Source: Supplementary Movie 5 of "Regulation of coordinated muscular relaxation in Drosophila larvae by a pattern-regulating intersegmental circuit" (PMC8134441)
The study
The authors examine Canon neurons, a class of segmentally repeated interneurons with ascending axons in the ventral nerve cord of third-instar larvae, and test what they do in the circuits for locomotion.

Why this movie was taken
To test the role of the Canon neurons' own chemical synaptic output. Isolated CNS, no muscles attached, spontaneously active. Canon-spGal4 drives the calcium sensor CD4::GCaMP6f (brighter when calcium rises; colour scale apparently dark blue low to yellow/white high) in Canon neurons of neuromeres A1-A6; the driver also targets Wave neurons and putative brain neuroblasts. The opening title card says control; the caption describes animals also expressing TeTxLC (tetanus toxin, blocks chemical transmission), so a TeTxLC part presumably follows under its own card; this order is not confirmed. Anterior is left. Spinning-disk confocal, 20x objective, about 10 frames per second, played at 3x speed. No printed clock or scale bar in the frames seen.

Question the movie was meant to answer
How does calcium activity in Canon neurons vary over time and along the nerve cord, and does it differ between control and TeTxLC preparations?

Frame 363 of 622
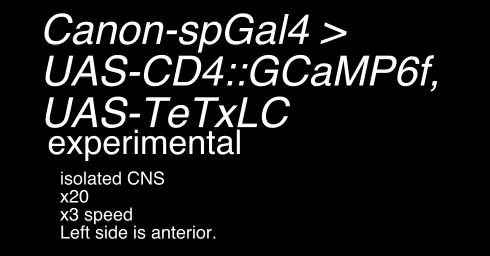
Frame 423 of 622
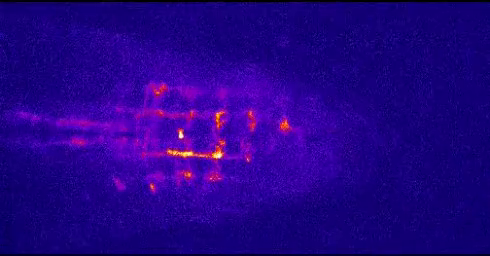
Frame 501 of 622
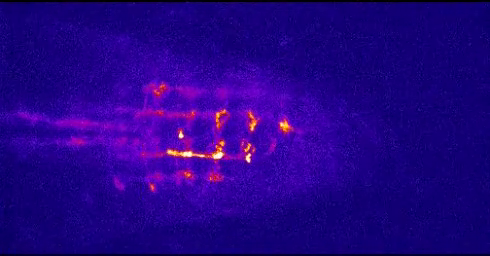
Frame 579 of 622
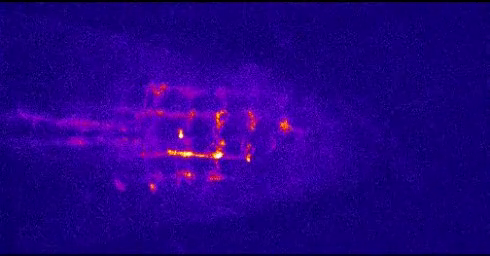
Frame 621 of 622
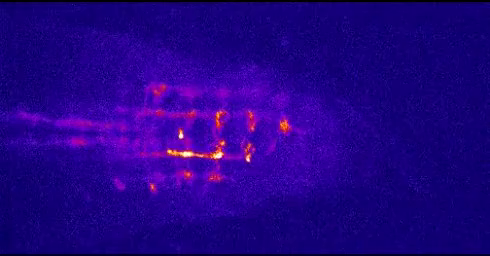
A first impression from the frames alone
Each stalled anterior wave is followed by delayed rear activity, both times involving the same side of the fifth neuromere. Seen: after the first stalled event (461-479), rear neurites rise at 497-514, strongest on one side of the fifth. After the second stalled wave (532-567), the same side rises again by 603 and stays raised at 621. Earlier notes put the delays at about 1.6 s and 3 s. Inference: a motor wave may cross the middle segments without recruiting Canon there, a rear generator may be released when an anterior wave fails, or this may be an unrelated local rhythm. The unequal delays weaken the idea of a single slow travelling wave.

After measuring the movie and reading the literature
Rear nerve-cord activity follows two stalled front waves
In one fly-larva nerve cord whose Canon neurons cannot release transmitter, rear neurites on one side lit up after each of two stalled front waves; two pairs cannot show that the stall causes it, and it most resembles the spontaneous rear bursts already known in isolated cords.

Canon neurons normally fire head to tail during fictive backward crawling. In the control half of this movie two waves run from the front rung to the rear rung in about 3 s. In the TeTxLC half two front events fade: the first dies at the second-to-third rung, the second reaches the fourth weakly.

The reader's rear activity is real: it followed a stalled front event in 2 of 2 pairs, in one cord. First, neurites of the two rearmost rungs and part of the fourth switch on together at frames 491-495 and hold a plateau of about 2.4 s. Then the same lower side of the fifth rung rises from 573, with a weak partner in the sixth, and is still raised at the end; the other side joins only the first time. Drift, cuts and saturation do not explain it.

Its cause is untested. No motor neurons were recorded here, and two pairs are too few: circular shifts give this order 46% of the time. A hidden motor wave fits the delay of the first event but not its synchronous onset, and fails for the second, where the wave got to the fourth rung at 547 while the fifth stayed flat until 573. Release by a failed wave cannot be excluded. Weaker rear rises occur in the control without any stall, but before 2 of 2 waves; after the waves there is only an ambiguous shoulder once and nothing the second time.

The reading I favour, at about 58%, is that the rear end bursts by itself between backward attempts. Fig. 1c of the source shows A5 motor-neuron bursts between waves. Fig. 6h stops at A4, so the strongest site is not plotted; small late A4 bumps are drawn but unmentioned, including one after a complete TeTxLC wave. Against this reading, the second event is nearly one-sided, whereas published posterior bursts are bilateral, and Canon is reported inactive in forward waves.

The phenomenon has a name. Posterior bursts are described in isolated cords, and PMC12088524 describes 'see-sawing' of anterior and posterior bursts that both fail to become waves. What remains new is rear Canon activity outside a travelling wave, two events in one cord. Larger rear responses under TeTxLC are seen at the fifth rung, but not at the sixth upper site, where the control rises are larger, so that idea is only a weak lead. Imaging motor neurons and A5/A6 Canon together over many bursts would decide.

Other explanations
1. Hidden motor wave reaching the rear while mid-cord Canon stays silent (about 15%). For: event 1 delay (S1 peak to S5-lower peak 24 frames) is near the control 30; the paper shows muscle waves complete under TeTxLC. Against: synchronous onset and plateau in event 1; front 2 reached S4 at 547, so S5 was due near 555, but it stayed flat until 573. Fits 1 of 2.
2. Rear generator released by a failed front wave (about 15%). For: 2 of 2 order; no clear rear rise after control wave 2. Against: rear rises before 2 of 2 control waves; 46% chance order; in Fig. 6h a small late A4 bump also follows the one complete TeTxLC wave drawn.
3. Local activity of one cell or another driver cell type, e.g. Wave (about 10%). For: event 2 is one-sided. Against: event 1 spans both sides and S4-S6; Wave was flat during Canon waves in Supp. Fig. 7a, which does not cover rear bursts.
4. Focus, drift or display artefact (about 2%). Against: drift at most 0.05 px, change confined to rear neurites.

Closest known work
Nearest: PMC12088524 (opened). Isolated larval cords show anterior and posterior bursts (aborted backward and forward waves), including 'see-sawing', where they alternate and neither becomes a wave. Same: the order seen here. Differs: glutamatergic neurons, no TeTxLC; Canon only cited.
PMC4637366 (opened): synchronous posterior activity with no wave following in 23% of cases. Differs: motor neurons, no link to a stalled backward wave.
PMC9018013 (opened): defines posterior bursts (A8-A5, bilaterally symmetric). Differs: pharmacology; event 2 here is one-sided.
PMC10409504 (opened): posterior synchronous bursts and interwave activity in A31c/A26f. Differs: other interneurons, mainly forward cycles.
PMC8134441 (source, opened).
Left as new: rear Canon neurites active outside a travelling wave, 2 events in 1 TeTxLC cord.

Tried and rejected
Delayed continuation of the front wave: fits 1 of 2 events. Stall-triggered release: neither shown nor excluded (46% chance order; control rises precede waves; none clear after control wave 2). Alternation: correlation -0.38 at the 7th percentile, not significant; S5-upper and S6-upper overlap front event 2, and before front event 1 rear rises were very small and did not clearly end. General enlargement under TeTxLC: contradicted at S6-upper. Drift, cuts, saturation: excluded. Movies 1 and 2: no clear between-wave Canon soma activity by eye, not a comparable test. Figures 1c and 6h were read by eye, not digitised. Literature searches gave no report of rear Canon bursts after stalled waves.

